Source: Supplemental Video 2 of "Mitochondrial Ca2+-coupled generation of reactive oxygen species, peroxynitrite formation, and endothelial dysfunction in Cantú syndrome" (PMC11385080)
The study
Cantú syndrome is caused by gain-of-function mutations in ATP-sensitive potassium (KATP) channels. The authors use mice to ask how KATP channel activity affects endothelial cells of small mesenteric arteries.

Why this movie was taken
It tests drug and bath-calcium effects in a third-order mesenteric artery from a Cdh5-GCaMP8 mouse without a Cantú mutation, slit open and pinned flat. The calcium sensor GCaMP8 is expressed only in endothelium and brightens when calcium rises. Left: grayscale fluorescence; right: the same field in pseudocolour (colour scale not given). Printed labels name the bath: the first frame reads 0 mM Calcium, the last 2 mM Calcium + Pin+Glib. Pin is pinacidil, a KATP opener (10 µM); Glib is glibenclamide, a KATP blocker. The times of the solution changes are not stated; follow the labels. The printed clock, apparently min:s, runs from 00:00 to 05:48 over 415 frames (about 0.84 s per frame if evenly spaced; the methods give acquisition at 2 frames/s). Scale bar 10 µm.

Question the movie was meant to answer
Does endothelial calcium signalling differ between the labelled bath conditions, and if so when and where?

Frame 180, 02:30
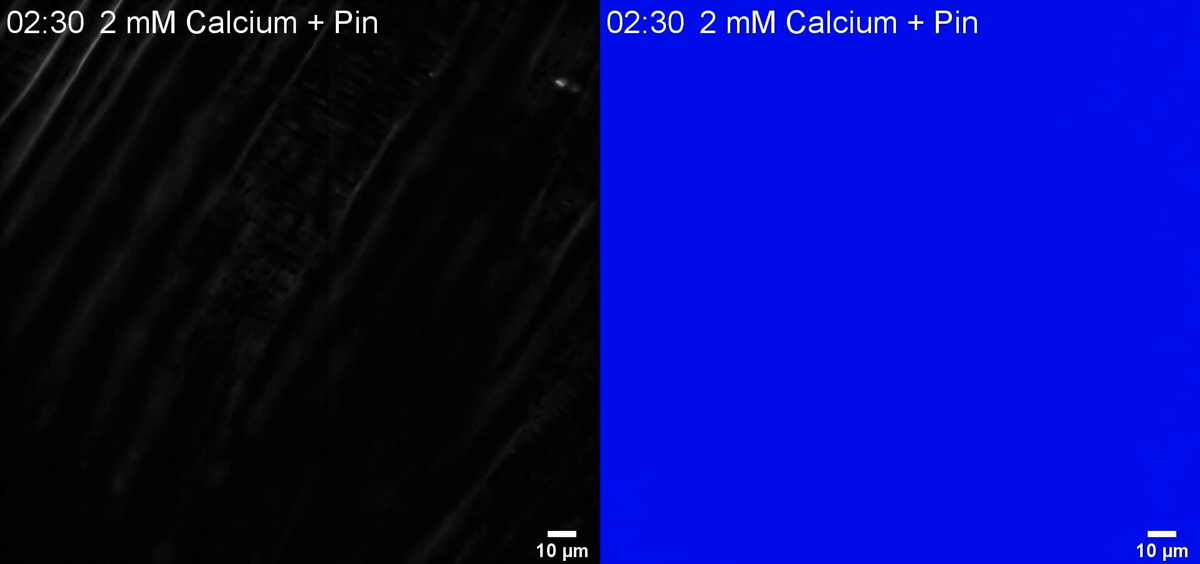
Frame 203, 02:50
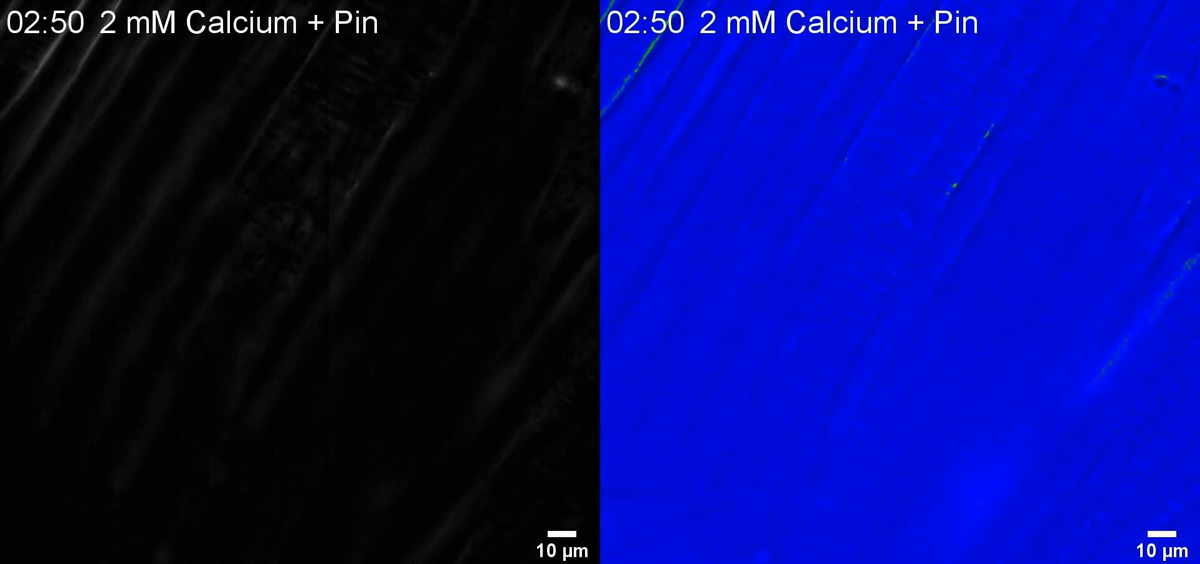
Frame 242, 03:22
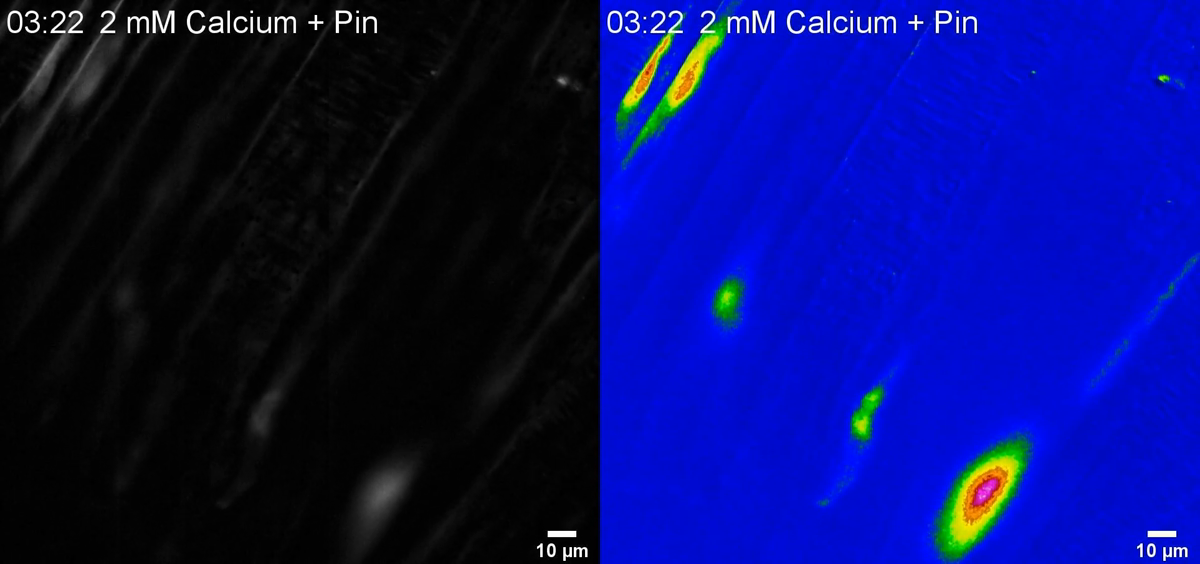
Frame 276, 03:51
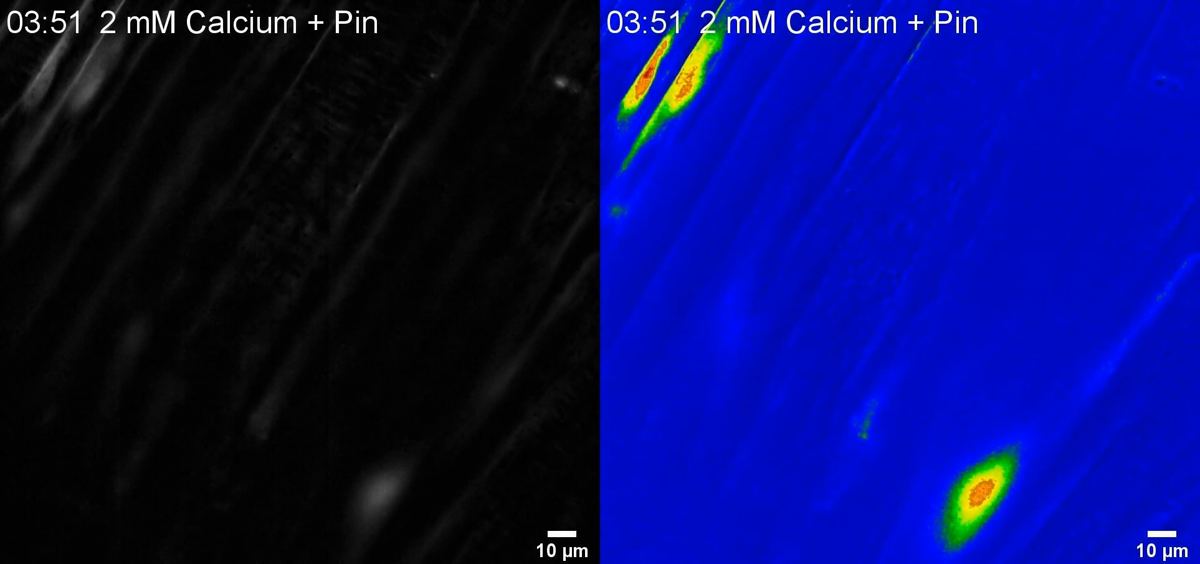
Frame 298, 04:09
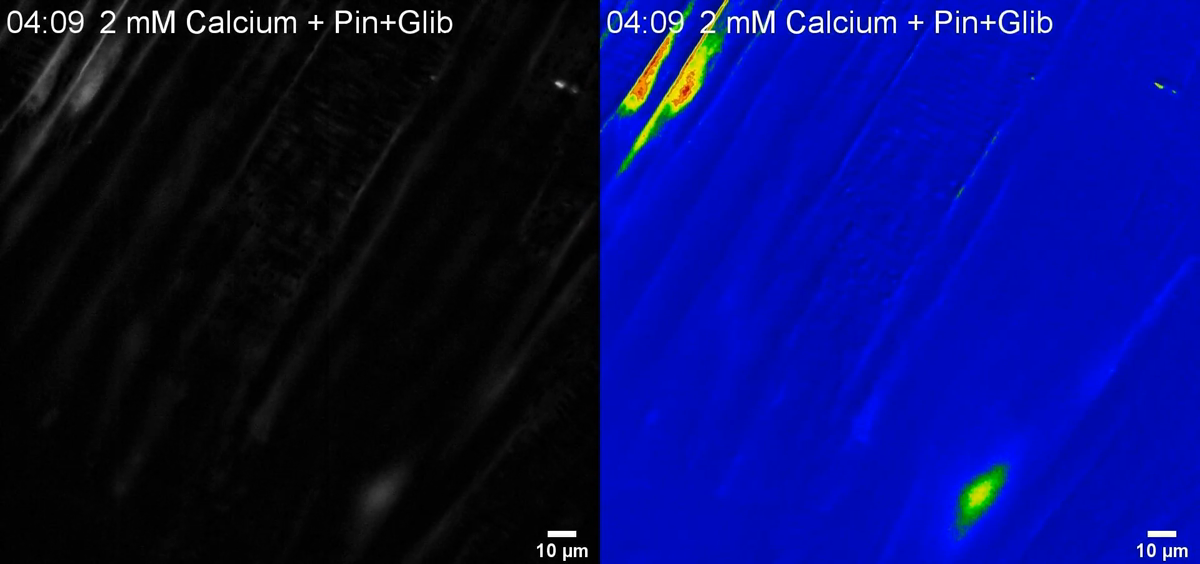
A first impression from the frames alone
The calcium response peaks and declines in several cells while bath calcium and pinacidil are unchanged. Frames: after the label changes to 2 mM calcium, separate cells rise over 20-55 s. The small site fades from about 03:28, the tapered cell from about 03:37, the spindle from about 03:32, and one pair member from about 04:02, all before glibenclamide is on the label. Established: returning calcium after a calcium-free period can produce a temporary overshoot through store-operated entry, which ends as stores refill and channels inactivate. Inference: much of the signal credited to pinacidil plus calcium may be an add-back overshoot in a few cells, so part of any apparent glibenclamide inhibition would be its natural decay. The pair member that stays high shows that the decline is not universal.

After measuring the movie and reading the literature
Half the responding sites fade before the blocker
In one mouse artery, three of six sites in the vessel lining that lit up when calcium was returned with a potassium-channel opener had lost half or more of their rise before the blocker was added, a fourth flashed on and off throughout, and two stayed bright until about the time the blocker arrived, so time alone explains some of the later dimming but not all of it.

The tests that would settle the cause cannot be run from these files: calcium add-back without pinacidil, add-back with an Orai blocker, and a vehicle change in place of glibenclamide. What follows is what one recording shows.

When 2 mM calcium was returned with pinacidil, a handful of endothelial sites responded out of step, the spindle and tapered cells about 28 s after the label and the pair about 20 s later. Of the six named sites, three fade before glibenclamide is on the label: the spindle loses 48-50% of its rise, the tapered cell 66-70%, and the upper small site 94% or more. Segmenting the field without choosing cells gives 4 of 8 regions losing at least 40%. Texture beside the fading cells and the quiet background are stable, so focus and bleaching are poor explanations.

The other three sites do not fit a uniform fade. The lower small site oscillates, twice under pinacidil and four complete times under glibenclamide. The two pair cells lose only 1-4% before the label and fall promptly after it. That is what a real blocker effect would look like, though the left cell may turn slightly early and the tissue is moving. I had thought that the spindle stopped falling after glibenclamide; drift correction removes that.

The colour panel makes the switch look more abrupt than it is. It is reset at frame 299, so coloured area drops from 2.0% to 0.06% while grayscale barely changes.

The first reader's interpretation is partly supported. At three of six sites some or most of the fall precedes the blocker, so natural decay contributes to any before-and-after comparison in this clip. The store-operated overshoot is untested. Supplemental Fig. 7 shows self-ending events with thapsigargin present, so store refilling is not needed for such events to end, although carbachol was there too. The nearest outside paper opened emptied stores with CPA in cultured cells.

The behaviour does not clearly generalise. In the paper's carbachol experiments, activity in three of four representative traces continues or surges up to glibenclamide, and Video 3 surges late in pinacidil.

The paper already plots the decline: Supplemental Fig. 8B, from this field, is near baseline at all sites but one before the glibenclamide bar, without comment. Its plotted pair and spindle events are shorter than in the movie, for reasons I could not reconstruct. Its claim rests on six arteries, which one clip cannot overturn. This is an ordinary caution about a missing time control, not new biology.

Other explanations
Rivals 1 and 2 are mechanisms inside the best explanation and may overlap.
1) Store-operated add-back overshoot, ending as stores refill: about 25%. For: at least 10 min calcium-free in Methods; add-back entry is known in depleted endothelial cells. Against: one oscillator and two sustained cells; those papers emptied stores with drugs; Supplemental Fig. 7 shows separate, self-ending events with thapsigargin present, so ending need not require refilling (carbachol present). Not tested here.
2) KATP-driven influx with ordinary feedback, oscillation and clearance: about 45%. For: the authors show pinacidil hyperpolarises endothelial cells. Against: no pinacidil-free add-back, so dependence on pinacidil is not shown.
3) Glib caused the fall everywhere, arriving before its label: about 5%. Against: fading sites start down at about f249-258, 40 s early. Exact switch times are not stated.
4) Focus, drift or bleaching: about 5%. Against: local texture, background and three ROI sizes. Cell-depth changes in epifluorescence are not fully excluded.
5) Colour rescaling: excluded for the decline, which is in grayscale; it does cause the abrupt disappearance at f299.
6) Glib acts on the pair: about 60% for those two cells. Against: the left begins near f290, and calcium itself took about 28 s to show, so an immediate effect is surprisingly fast.

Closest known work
PMC11385080 (source, opened in passages and figures): the same recording and the nearest match. It plots the decline; only the per-site count, the oscillator and the colour reset are added here, as criticism of one clip.
PMC7985063 (opened in passages), nearest other paper: 2 mM Ca restored to HUVEC after CPA raises calcium, reduced by GSK-7975A. Same manoeuvre; differs in SERCA block, cultured cells, no KATP drug.
PMC5316956 (opened in passages): thapsigargin then 2 mM Ca gives a second peak in endothelial cells. Same differences.
PMC3323825 (opened in passages): review of add-back and inadvertent depletion.
PMC9967124 (opened in passages): review of endothelial store-operated entry.
PMC6692577 (search abstract only): heterogeneous TRPV4-evoked responses in intact endothelium.
No other paper on pinacidil plus calcium add-back in endothelium turned up in the searches made.

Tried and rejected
My own earlier claim, withdrawn: that the spindle stops falling after Glib. Fixed ROIs gave a slope near zero, but with drift correction it keeps falling at f299-310 (-0.66 to -0.99 % of peak per s, against -0.54 to -1.37 before) and flattens only later.
Tile event counts as proof of more activity under Glib: rejected, since background rises and tissue moves after about f310.
Brief events after the CCh + Vehicle label in Videos 1 and 3 as evidence on add-back: dropped, because carbachol is present and the calcium change is not labelled.
Focus, bleaching, saturation and duplicates as causes: not supported. Colour panel across f299: unusable. Moving-baseline reconstruction of 8B: failed.

